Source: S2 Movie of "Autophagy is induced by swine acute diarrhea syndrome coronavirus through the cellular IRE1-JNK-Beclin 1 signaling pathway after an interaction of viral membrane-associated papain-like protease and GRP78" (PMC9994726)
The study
The authors infect cultured cells and piglets with SADS-CoV and test, with blots, microscopy, drugs and gene knockdown, how the virus and the cell's autophagy machinery affect each other.

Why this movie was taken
It is the uninfected control for a matching movie of infected cells. Vero E6 cells (monkey kidney line) carry a GFP-RFP-LC3 plasmid and were mock infected with plain medium (DMEM), with imaging after the 1 h absorption step. LC3 is an autophagosome marker. GFP (green) is quenched in acidic compartments while RFP (red) is more stable; both together look yellow. Single view, live confocal imaging, both channels overlaid. No clock or scale bar is visible in the two frames checked, and the frame interval is not stated. The ApowerEdit logo is from video software. The last usable frame has blocky, multicoloured patches that look like file corruption, not cells.

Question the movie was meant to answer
How is tagged LC3 distributed in mock-infected cells, and do its pattern and colour change over time?

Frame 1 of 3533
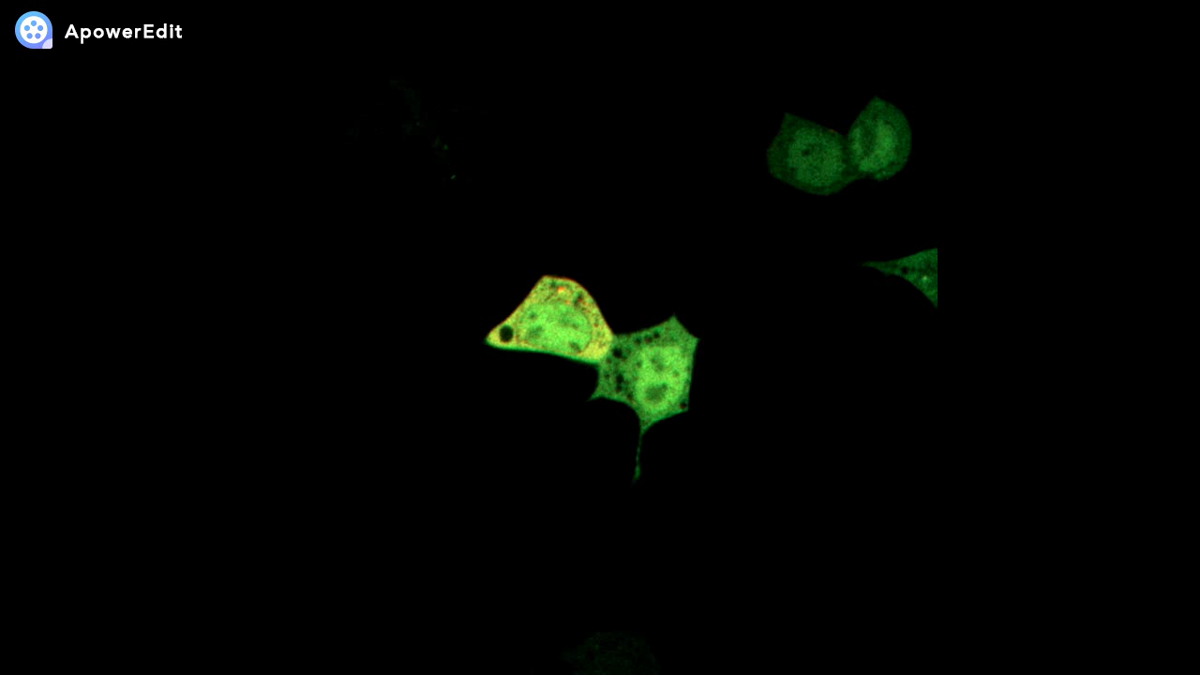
Each visible Vero E6 cell makes LC3 fused to GFP and RFP, so the tag follows LC3 through autophagy. It is known from other work that LC3-I is soluble, and that autophagy attaches it to lipid on growing autophagosomes, turning a diffuse pool into puncta. New autophagosomes carry both signals; after fusion with lysosomes, acid quenches GFP while RFP persists. Here the cells received only medium, so the movie probes basal autophagy and any effect of handling or imaging, as the baseline for infected cells.

At the start most tagged LC3 is unrecruited: it fills cytoplasm and nucleus smoothly, is sparser in patches that are probably nucleoli, and forms few puncta. The brightest cell has the strongest cytoplasmic RFP and a small RFP-rich focus beside its nucleus, possibly a few autolysosomes, although one frame cannot show flux. Its neighbour and the dimmer cells are GFP-dominated even in the nucleus, which is not acidic, so the overall GFP-to-RFP balance probably reflects expression, RFP maturation or display settings rather than acidification. The two central cells also contain round vacuoles that exclude the reporter and lack a clear LC3 rim; they could be endosomes, lysosomes or lipid droplets, and are not evidence of autophagosomes.

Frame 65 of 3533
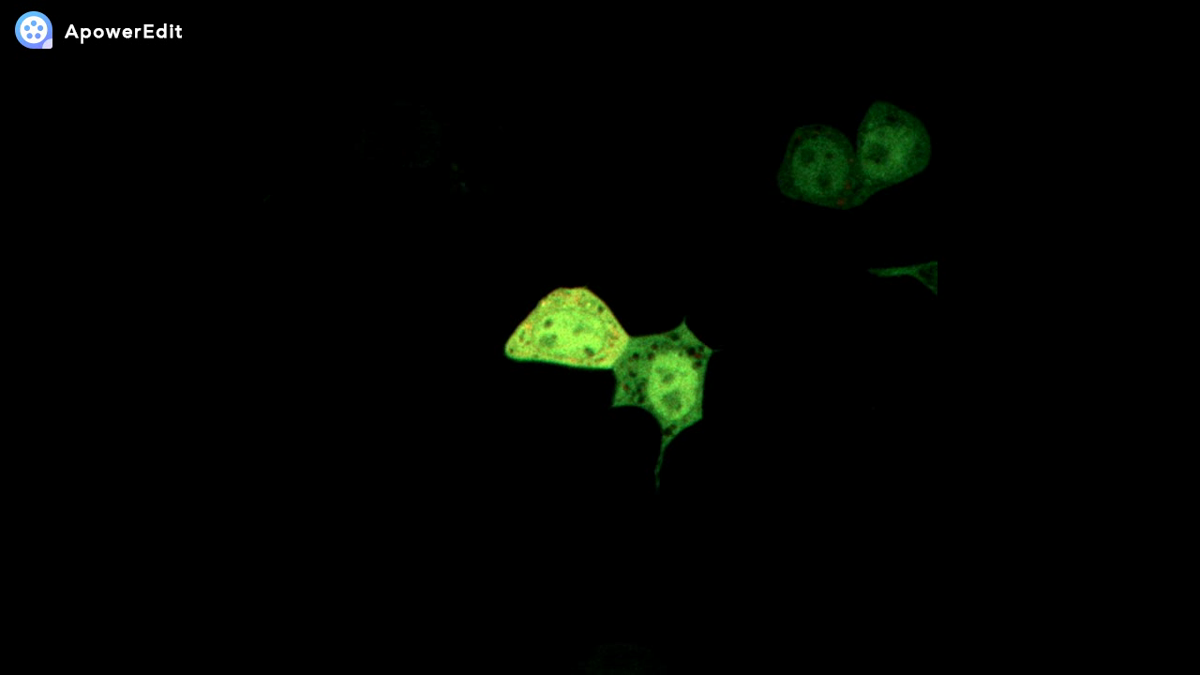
Basal autophagy stays modest: most LC3 remains diffuse in cytoplasm and nucleus, with no lasting rise in puncta. The brightest cell's RFP-rich focus beside the nucleus gives way to small, scattered spots, some carrying both signals. This probably reflects moving autophagosomes and autolysosomes, though single spots cannot be followed between samples.

In its neighbour, tiny RFP-dominant specks now lie within or against some of the dark vacuoles. This suggests that a few of these are acidic lysosomes or autolysosomes that have received LC3, refining my earlier caution; most still lack signal. Similar specks come and go in the dim pair, consistent with a low basal load sampled by a thin optical section.

The brightest cell's large tip vacuole varies in size, then is missing in the latest views. It may have shrunk, fused or left the focal plane. Focus matters here, because the neighbour's thin process also fades and returns, so it was not lost.

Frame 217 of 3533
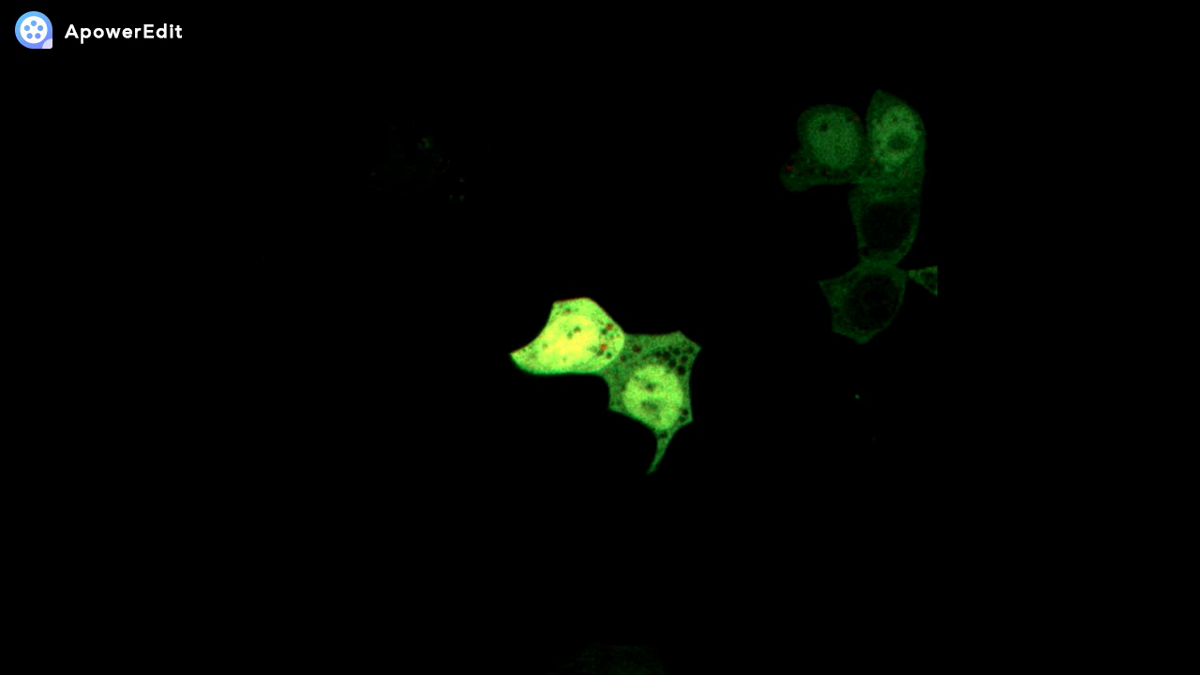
Autophagy stays at a low basal level, but the brightest cell now shows clearer RFP-dominant bodies near its junction with the neighbour, some against vacuoles. They are probably autolysosomes whose acidity has quenched GFP; clustering or focus could also make them stand out. In some views the neighbour holds one bright punctum, possibly an autophagosome not yet acidified. Most LC3 remains diffuse.

The brightest cell's nucleus gains both signals, and nuclear RFP goes from about equal to the cytoplasm to about 1.6 times it. Nuclei are not acidic, so this is not autophagic flux. In COS-7 monkey kidney cells soluble tandem-tagged LC3 settles about 1.8-fold higher in the nucleus, without needing lipidation [PMC2843706], so this cell may be moving toward that balance; a changed optical section could add to it. Its tip vacuole reappears, enlarges, then vanishes as that end narrows and its edge turns concave, so the earlier disappearance was not final.

The dim pair pushes out rounded lobes. Below it two more cells appear in place, as faint cytoplasm around dark nuclei, and brighten. They probably began expressing the reporter, although spreading or a focus change is possible. The neighbour's process ends shorter and thicker, suggesting partial retraction.

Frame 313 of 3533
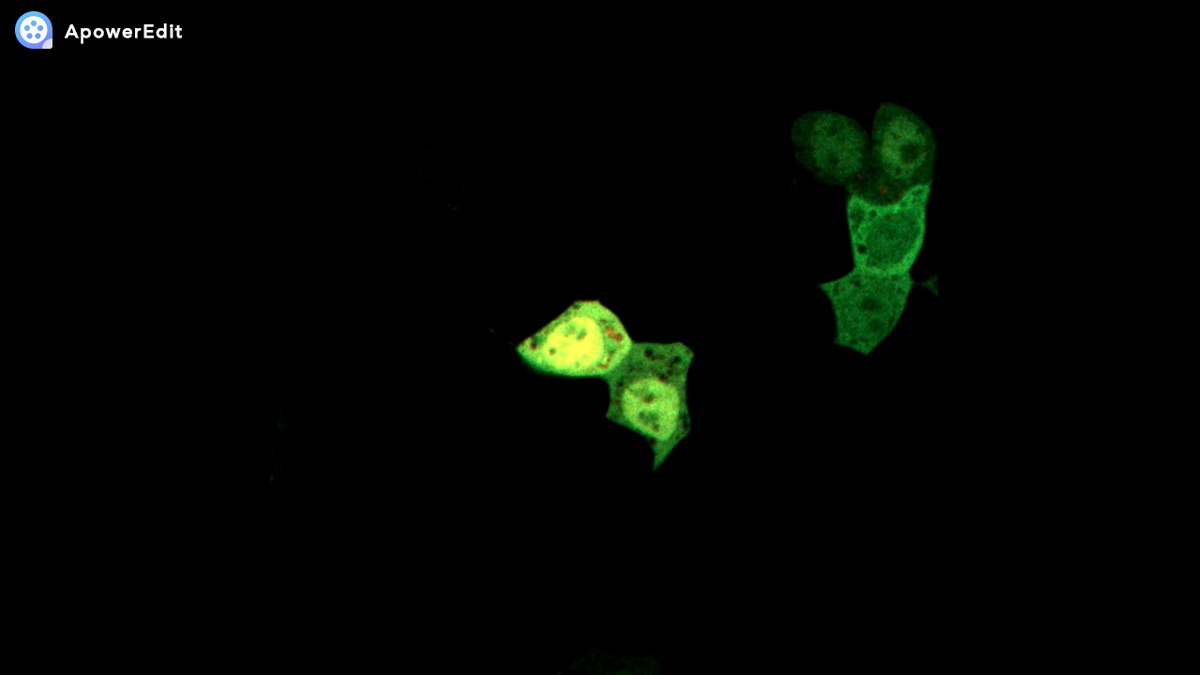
The two cells below the dim pair are accumulating tagged LC3, probably because they recently began expressing the plasmid. Their GFP rises three- to fourfold while the pair above does not brighten, which argues against a display or laser change and makes expression likelier than the spreading or focus change I also considered. The cytoplasm brightens first and the dark nuclei then partly fill, as expected if new protein is made outside and enters slowly; in COS-7 cells tagged LC3 crosses into the nucleus much more slowly than GFP alone [PMC2843706]. The signal is almost all GFP, perhaps because RFP matures more slowly, but partly because weak RFP falls below the display's black level in every dim cell. It stays diffuse around dark vacuoles, so this is a growing soluble pool, not autophagy induction.

In the brightest cell, RFP-dominant bodies recur beside the nucleus, drop out, then return as a cluster. This fits a small, mobile autolysosome population sampled by a thin section, with no clear rise in flux.

The left cell of the dim pair narrows its speck-bearing lobe to a rounded body that then disappears, through retraction, detachment or loss of focus. The neighbour's process shortens further into a wedge.

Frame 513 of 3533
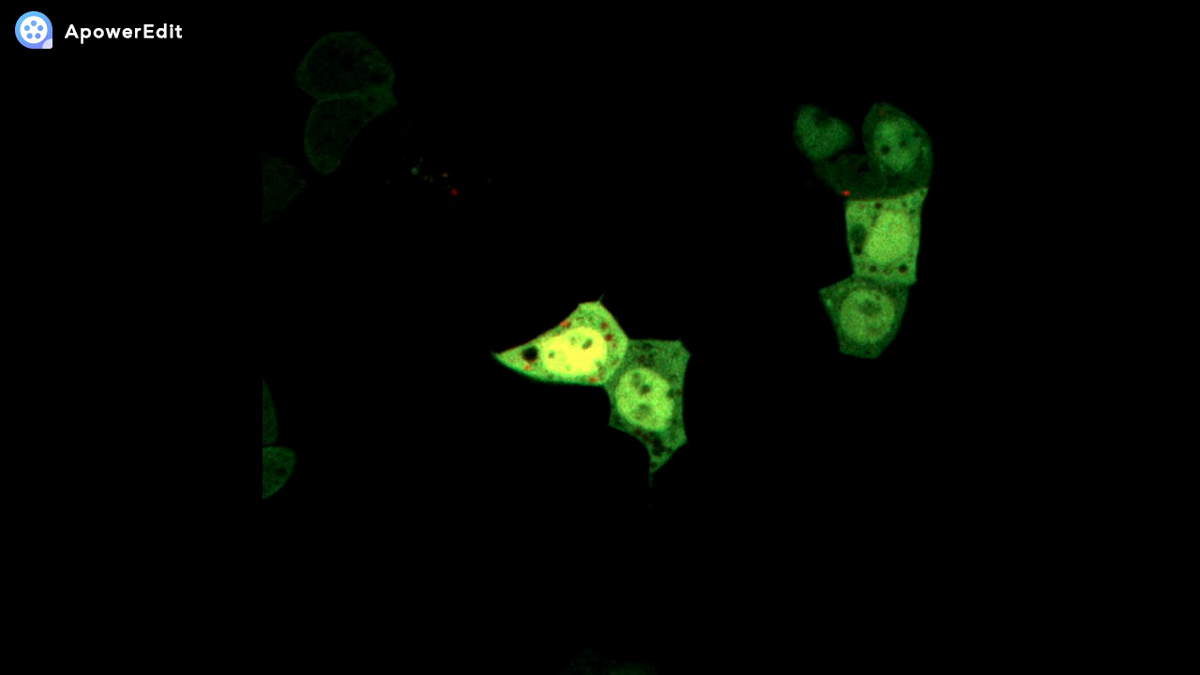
The two newly expressing cells are maturing their soluble LC3 pool. Their nuclei, dark before, fill until they outshine the cytoplasm, and RFP catches up with GFP, most clearly in the upper cell. Acid quenching cannot explain a shift that includes the nucleus; RFP maturation probably contributes, and the display's black level exaggerates it by hiding weak RFP. Some of the upper cell's vacuoles now look RFP-tinted, probably lysosomes or autolysosomes previously too dim to see, so this need not mean new autophagy.

Far from these cells, a group of dim specks that carried mostly GFP becomes RFP-rich: their RFP rises about tenfold and its share of their signal goes from about 0.4 to 0.65. This is probably reporter entering acidic lysosomes or autolysosomes of a very dim cell. Nearby, faint GFP-bearing cells emerge with dark nuclei, probably beginning expression.

In the brightest cell, RFP-dominant bodies recur around the nucleus in the later views, but most LC3 stays diffuse; the thin RFP rim along its edge is a small offset between channels. The neighbour repeatedly shows one bright punctum, probably an autophagosome. The brightest cell's tip vacuole returns as that end lengthens. The dim pair's left cell contracts, and the neighbour's process re-extends as a thin strand and shortens again, so the earlier retraction was not lasting.

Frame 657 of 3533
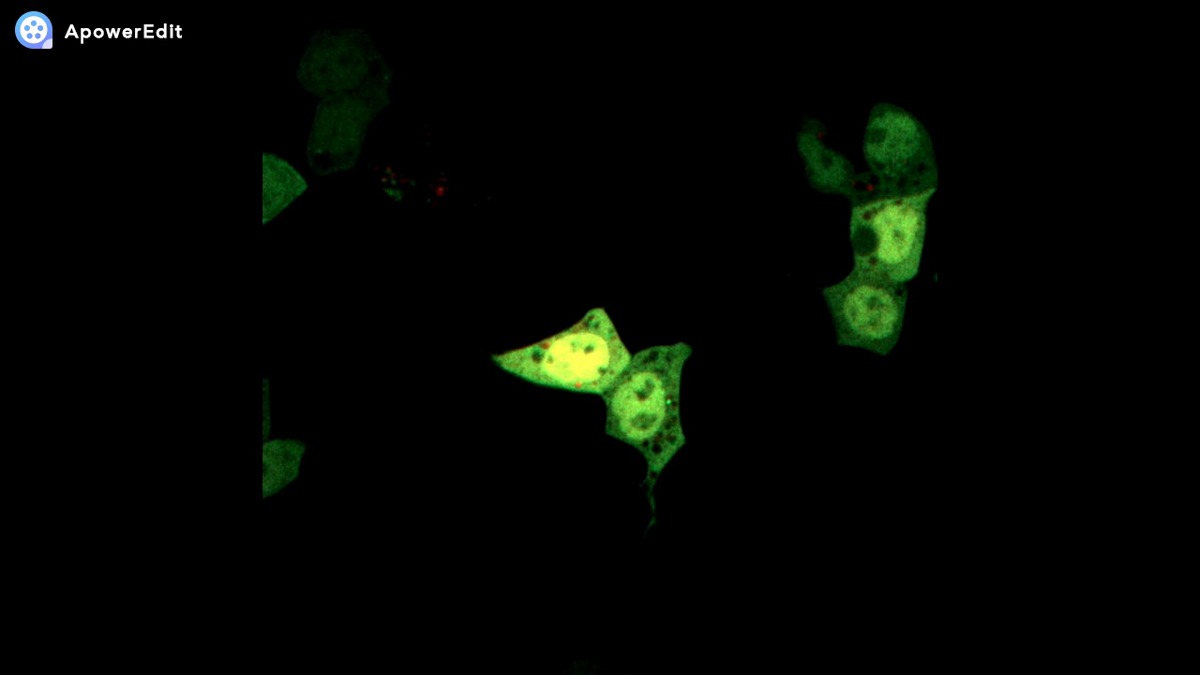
Basal autophagy continues without a sustained rise in the central cells. The neighbour's compact punctum, seen off and on since early, is now visible in many views as it moves along the flank beside the nucleus. It carries both GFP and RFP in nearly the cell's own proportion, so it is probably an autophagosome not yet acidified, though a reporter aggregate is possible, and fusion with a lysosome is not seen. In the brightest cell, RFP-dominant bodies become more frequent and then thin out again, so autolysosomes did not keep accumulating.

The speck group far from these cells keeps gaining RFP, which now makes up about three quarters of its signal, while some specks still carry GFP. In the upper newly expressing cell, a large vacuole rounds up against the nucleus. It has no bright LC3 rim, so it is more likely endosomal or lysosomal than an autophagosome.

A cell at the far edge brightens nearly threefold in GFP. The faint pair above it stays dim overall, but its dark nuclei fill, repeating the order seen in the earlier new expressers and supporting new expression over a display change. The dim pair's left cell thins to a curved body, and the neighbour's process re-extends into a long strand. These mock-infected cells remain motile.

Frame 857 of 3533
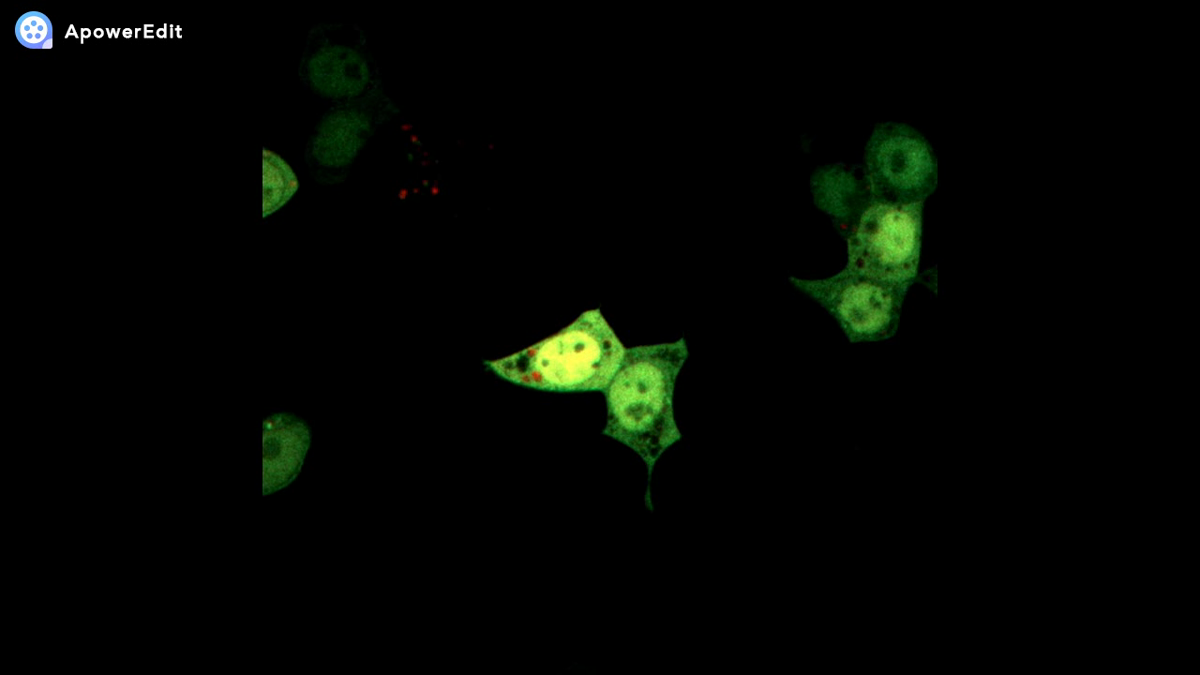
Autophagy in the central cells is still modest: most LC3 stays diffuse, and the brightest cell again gathers RFP-dominant bodies, now beside the vacuoles between its nucleus and tip. These autolysosomes come and go between views, so they show no sustained rise in flux. The neighbour's dual-signal punctum slides from beside the nucleus down to the process base, where it is last seen midway; one appears beside the nucleus again later. Conversion to an RFP-only body is not seen.

Beside the faint upper pair, the speck group goes on loading: its RFP nearly doubles while GFP does not rise, so RFP reaches about four fifths of its signal, with no visible cytoplasm around it. These are probably lysosomes or autolysosomes in a very dim cell. RFP resists lysosomal degradation and builds up even under basal autophagy [PMC9385206], so steady turnover could produce this without induction; ingested debris could look similar.

The upper edge cell gains RFP in its diffuse pool while its GFP levels off, as expected from RFP maturation. The lower newly expressing cell extends a lasting pointed protrusion, while the upper one's large vacuole disappears early without gaining an LC3 rim. The dim pair's left cell rounds up against its partners.

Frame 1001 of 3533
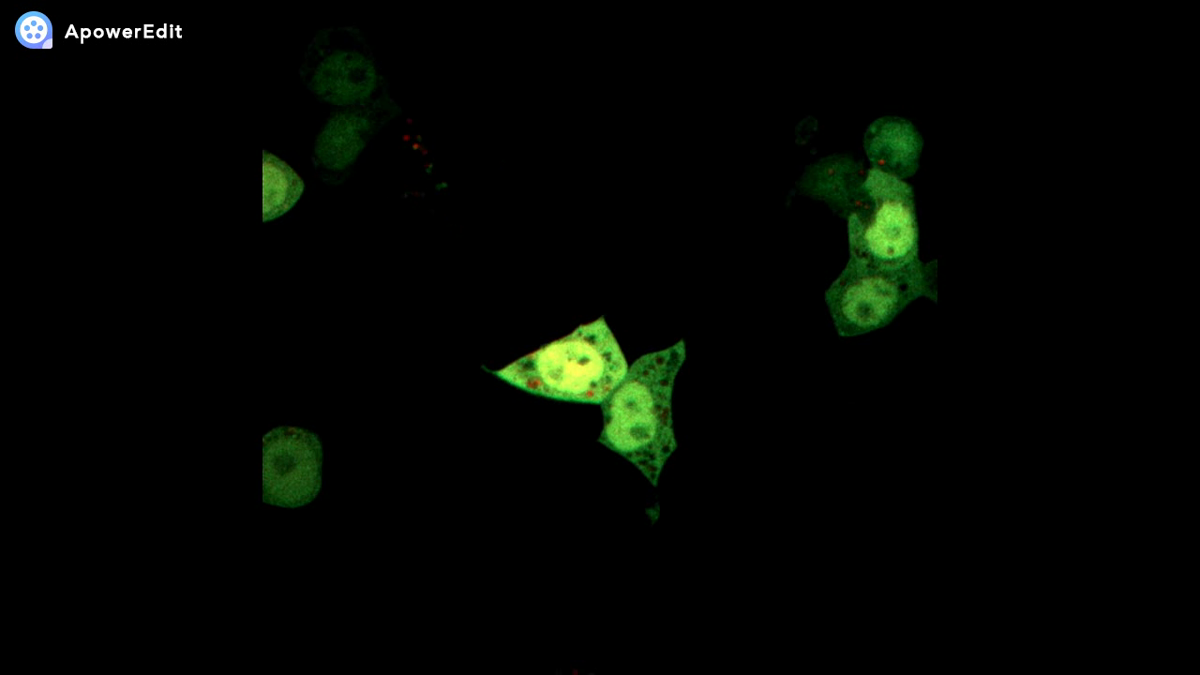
Basal autophagy continues at a low level, but the neighbour of the brightest cell looks more vacuolated. Reporter-excluding vacuoles spread from its process base along its flank into the upper arm, making the cytoplasm look foamy by the end. Most lack an LC3 rim and only some are RFP-tinted, so this is more likely endolysosomal swelling, or a changed optical section, than autophagosome build-up. A dual-signal punctum appears at different sites and drops out between them; it may be one mobile autophagosome, and its acidification is still not seen.

The neighbour's process thins until its tip looks like an isolated fragment, but a very faint thread bridges part of the gap in several views, so the tip is probably still tethered by a strand near the detection limit. The lower newly expressing cell retracts its pointed protrusion, so that was not lasting. The dim pair's right cell puts out a lobe, then contracts into a small sphere while its left partner re-spreads raggedly.

The speck group beside the faint upper pair scatters, then gathers into a short row. RFP holds at about four fifths of its signal, and some specks still bear GFP, so not all of it is strongly acidified.

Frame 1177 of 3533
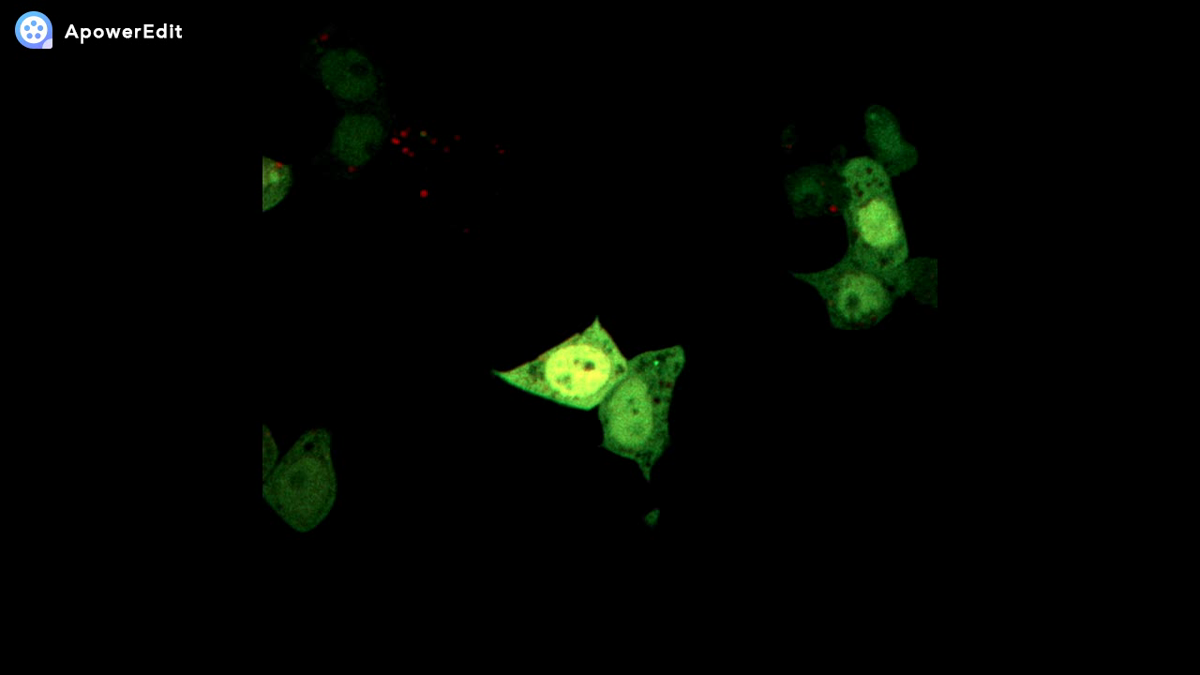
The central cells still show no sustained rise in autophagy. The brightest cell repeatedly gathers RFP-dominant bodies on the tip side of its nucleus and loses them again, ending with few. In the upper newly expressing cell, an RFP-tinted vacuole swells against the nucleus, then disappears; a compact RFP spot later sits at the border with its dim partner. It may be the same lysosome or autolysosome, but ownership is unclear.

The neighbour's foamy lower flank smooths while vacuoles remain in its upper arm, so the vacuolation was not progressive. A bright punctum is seen in that arm in several separate views. The cell's diffuse GFP and RFP begin to fade, by roughly a tenth and a fifth, which may be bleaching, slower expression or a change of focus rather than autophagy. Its process tip stays apart from the retracting base; short thread-like stubs recur on both sides, so whether it is severed cannot be told.

Beside the faint upper pair, the specks lose most of their remaining GFP as RFP rises, leaving them over nine tenths RFP, consistent with acidified compartments that keep collecting reporter.

The dim pair's rounded right cell elongates again, so its rounding was reversible. The lower newly expressing cell regrows a pointed protrusion, and the lower edge cell tapers as it moves inward.

